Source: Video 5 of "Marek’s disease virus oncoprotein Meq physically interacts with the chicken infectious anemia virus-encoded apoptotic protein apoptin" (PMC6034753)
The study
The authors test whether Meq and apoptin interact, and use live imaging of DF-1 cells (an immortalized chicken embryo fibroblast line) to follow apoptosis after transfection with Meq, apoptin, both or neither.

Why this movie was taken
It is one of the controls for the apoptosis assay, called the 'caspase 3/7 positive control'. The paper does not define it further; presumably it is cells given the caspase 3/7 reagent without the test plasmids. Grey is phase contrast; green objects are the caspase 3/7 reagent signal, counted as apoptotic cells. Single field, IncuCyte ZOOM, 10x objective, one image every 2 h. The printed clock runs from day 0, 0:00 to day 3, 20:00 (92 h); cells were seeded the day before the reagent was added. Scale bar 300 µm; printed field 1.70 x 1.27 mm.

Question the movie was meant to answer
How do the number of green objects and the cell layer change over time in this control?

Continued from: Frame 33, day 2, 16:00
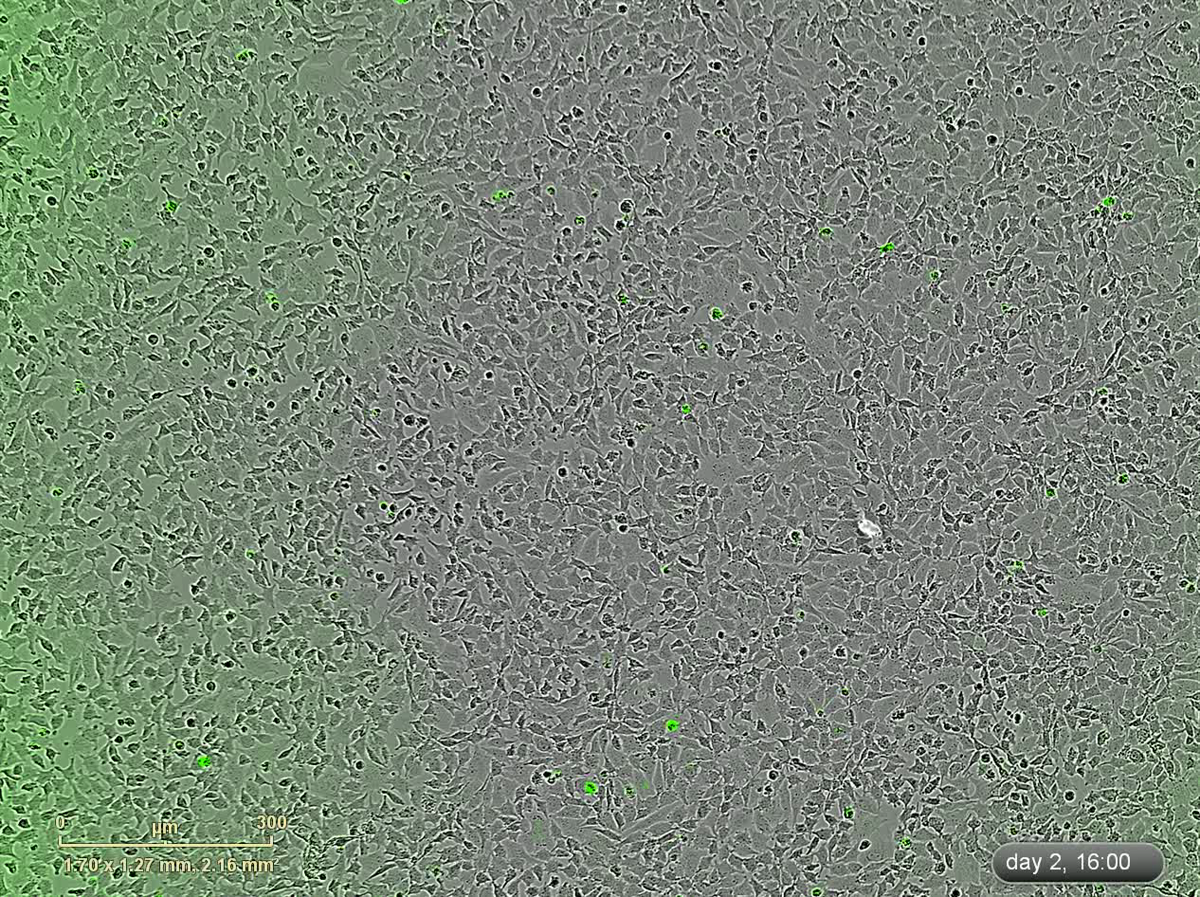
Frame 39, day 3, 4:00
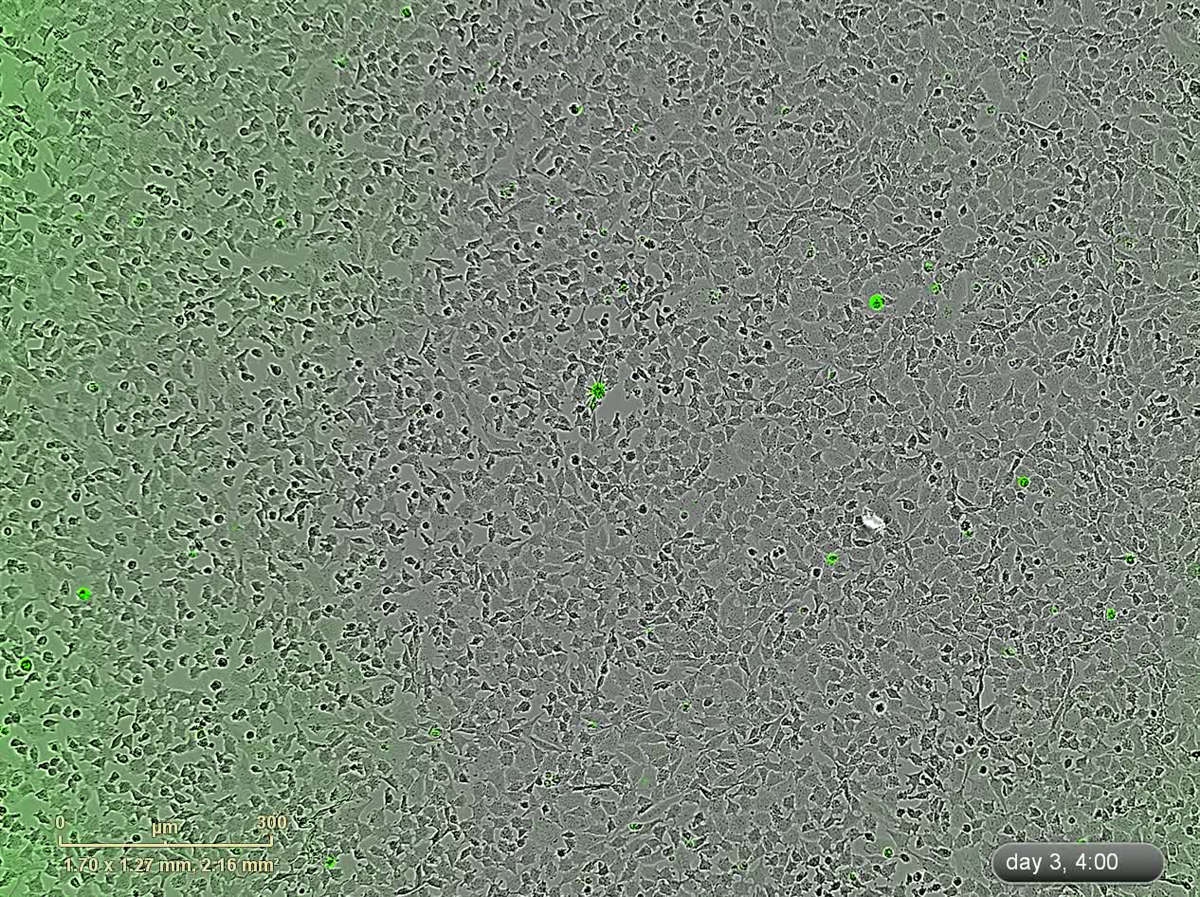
The fibroblasts keep shifting toward short, compact shapes while low-level apoptosis continues. The change is gradual, with fewer long spindles and many separate, angular cell bodies. Crowding probably still contributes. Smooth spaces between cell bodies are now common, though, so partial retraction in ageing medium deserves more weight than I gave it; thin lamellae could also fill those spaces unseen. Rounded cells dip at first and then become more common than at the start, so either division continues or more cells are losing their spread shape.

Caspase 3/7-positive cells stay near forty, mostly dim, apart from a short-lived increase in bright ones around day 3, 0:00; there is no wave of death. Two adjacent cells become bright within one 2 h step, consistent with abrupt executioner-caspase activation. Elsewhere a bright cell fades to a small remnant that probably stays about 10 h, whereas a neighbour that lights up later is gone within 4 h, so clearance varies. One labelled cell now has a spiky, lobed outline beside a small gap, with slender neighbours stretched toward it. It is probably blebbing or fragmenting while still tethered to them.

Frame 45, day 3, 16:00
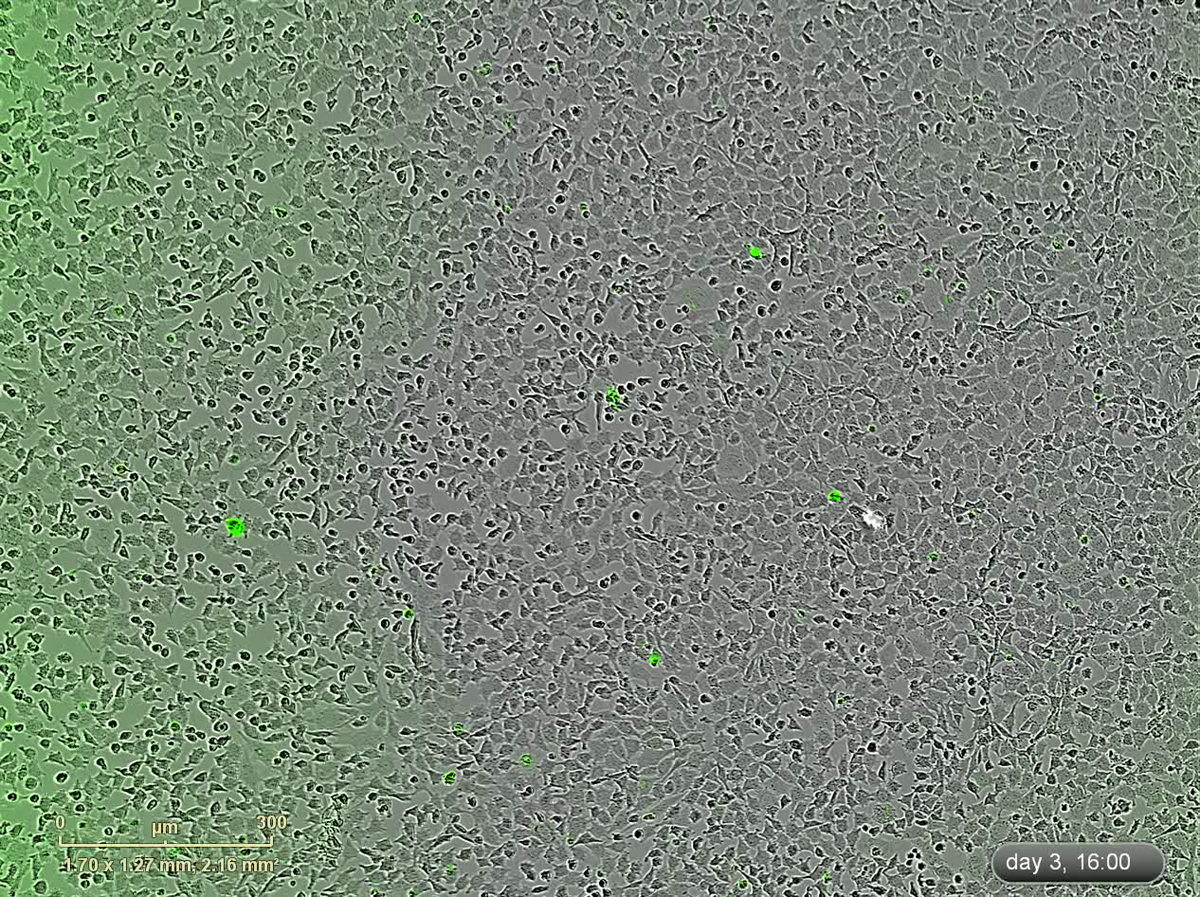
The fibroblasts keep a mostly continuous layer, but its regions increasingly differ. Toward the hazier side and centre, more cells are compact or rounded with smooth spaces between them; on the opposite side, they remain broad and fitted together. The side that opens most is one that began sparse, while the fitted side began densest, so partial retraction now explains the change better than crowding. Rounded cells increase by about half across the field, mostly without caspase signal. Some could be mitotic, but a rise alongside widening spaces fits weakening adhesion. Depleted medium could contribute.

Apoptosis stays sporadic and drifts lower, from nearly forty caspase 3/7-positive cells to nearly thirty, with only about nine clearly bright. The spiky labelled cell from my last note becomes part of a bright, multi-lobed clump about twice as large within 2 h, then breaks into dimmer spots over about 8 h. That supports fragmentation, but the clump's size suggests one very large cell or several dying together. The gap beside it does not close, and several unlabelled round cells now surround it. Another cell brightens within 2 h and dims almost in place over about 10 h, again showing fast activation and slow clearance.

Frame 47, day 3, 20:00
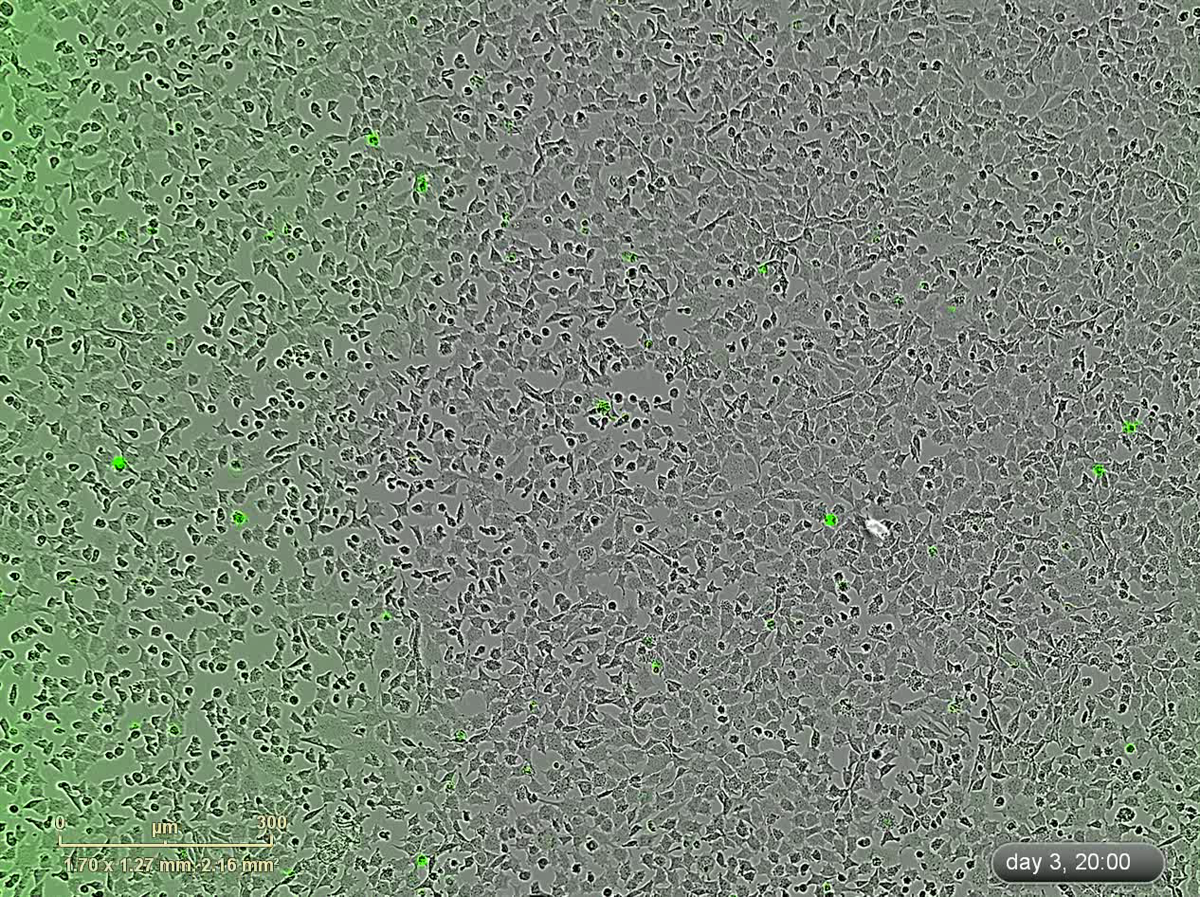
The fibroblasts end the movie attached in a mostly continuous layer, still more retracted toward the hazier side and centre, where spaces keep widening slightly. The gap beside the fragmenting clump does not heal but grows, with open substrate around it roughly doubling in 4 h. Neighbours there are not re-spreading, probably because they are themselves contracted; many are round and unlabelled.

Caspase 3/7-positive cells rise by about half, from nearly thirty to the low forties, and the clearly bright ones from about 9 to 20. Several bright ones are new, including pairs in separate regions, while the brightest earlier cell dims to a smaller, granular remnant, probably as its nucleus breaks up and dye-bound DNA disperses. Another becomes bright and fades to a dim spot 2 h later, so my earlier 6-10 h fading times do not fit every cell. Two more frames are too few to tell a fluctuation from the start of a trend.

Over the movie, caspase 3/7-positive cells climb after the disturbance at 16 h, peak at about sixty around the end of day 1 and early day 2, then fall by about half before this late upturn. This resembles background turnover rather than strong induction, despite the "positive control" name; the reagent clearly can report individual deaths.

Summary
DF-1 fibroblasts adhere, crawl and divide until neighbours limit their space; executioner caspases 3 and 7 stay inactive unless an apoptotic pathway triggers them, and the reagent reports their activity. At 0:00 the cells are sparse. By 12 h they have spread into spindles and colonized bare substrate. At 16 h cells across the field abruptly contract, the reagent-channel background changes in one step, and the first few caspase-positive cells appear; the reagent was probably added then, so earlier darkness does not show that caspases were idle. Most cells re-spread within 2 h. By day 1, 16:00 the layer is nearly closed, probably through spreading plus division, and about 55 cells are caspase-positive. The count peaks near sixty until early day 2, falls to nearly thirty by day 3, 16:00, then turns up at the end, while individual cells light up, fragment, dim or disappear. From day 2, 16:00 cells become more compact; by day 3, 16:00 spaces have widened unevenly and unlabelled round cells have increased, suggesting partial retraction more than crowding. At day 3, 20:00 the layer remains attached and mostly continuous.

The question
The movie answers this partly. Including dim ones, caspase-positive objects go from 0 (through day 0, 14:00) to about 3 (day 0, 16:00), 26 (day 1, 4:00) and 56 (day 1, 16:00), hold near 55-60 to early day 2, then fall to about 41 (day 2, 16:00), 37 (day 3, 4:00) and 28 (day 3, 16:00), ending at 44 (day 3, 20:00). The absolute numbers depend on how dim an object is counted; the rise, peak and fall do not. The layer goes from sparse to nearly closed by day 1, 16:00, then compacts and partly retracts without collapsing. Most cells are never labelled at once. Counted the same way, the apoptin well has a similar number on day 1 but ends near 140, and the transfection control near 70, so this resembles background turnover rather than strong induction. One field, no cell totals, different densities between wells and possible fading of the reagent prevent a death rate per cell, and the "positive control" label cannot be judged.

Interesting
1. Cells contract field-wide at 16 h and recover within 2 h. The negative control contracts at the same time, so the trigger was probably shared handling, cooling or a medium change, with reagent added to the reagent wells. I am confident of the event and that wells shared it, not of the exact cause. Check plate logs; repeat the disturbance with and without a ROCK inhibitor.

2. Late compaction is regional: cells round up and spaces widen toward the hazier side and centre, while the side that began densest stays fitted together. Caspase-positive cells decline through most of this period. The negative control rounds up far more with almost no labelled cells, so the reagent is not needed; weakened adhesion or medium depletion could cause this. I am fairly sure of the pattern, unsure of the cause. Refresh medium on day 2, map density, and stain focal adhesions.

3. Dying cells brighten within 2 h but fade over about 2 to 10 h or more, and the gap beside one fragmenting clump, seen from day 3, 4:00, is wider at 20:00. Clearance and gap closure may depend on neighbours' ability to spread. Variable fading is fairly certain; that link is a guess. Image every 5 min with membrane and nuclear markers, comparing fresh and aged layers.

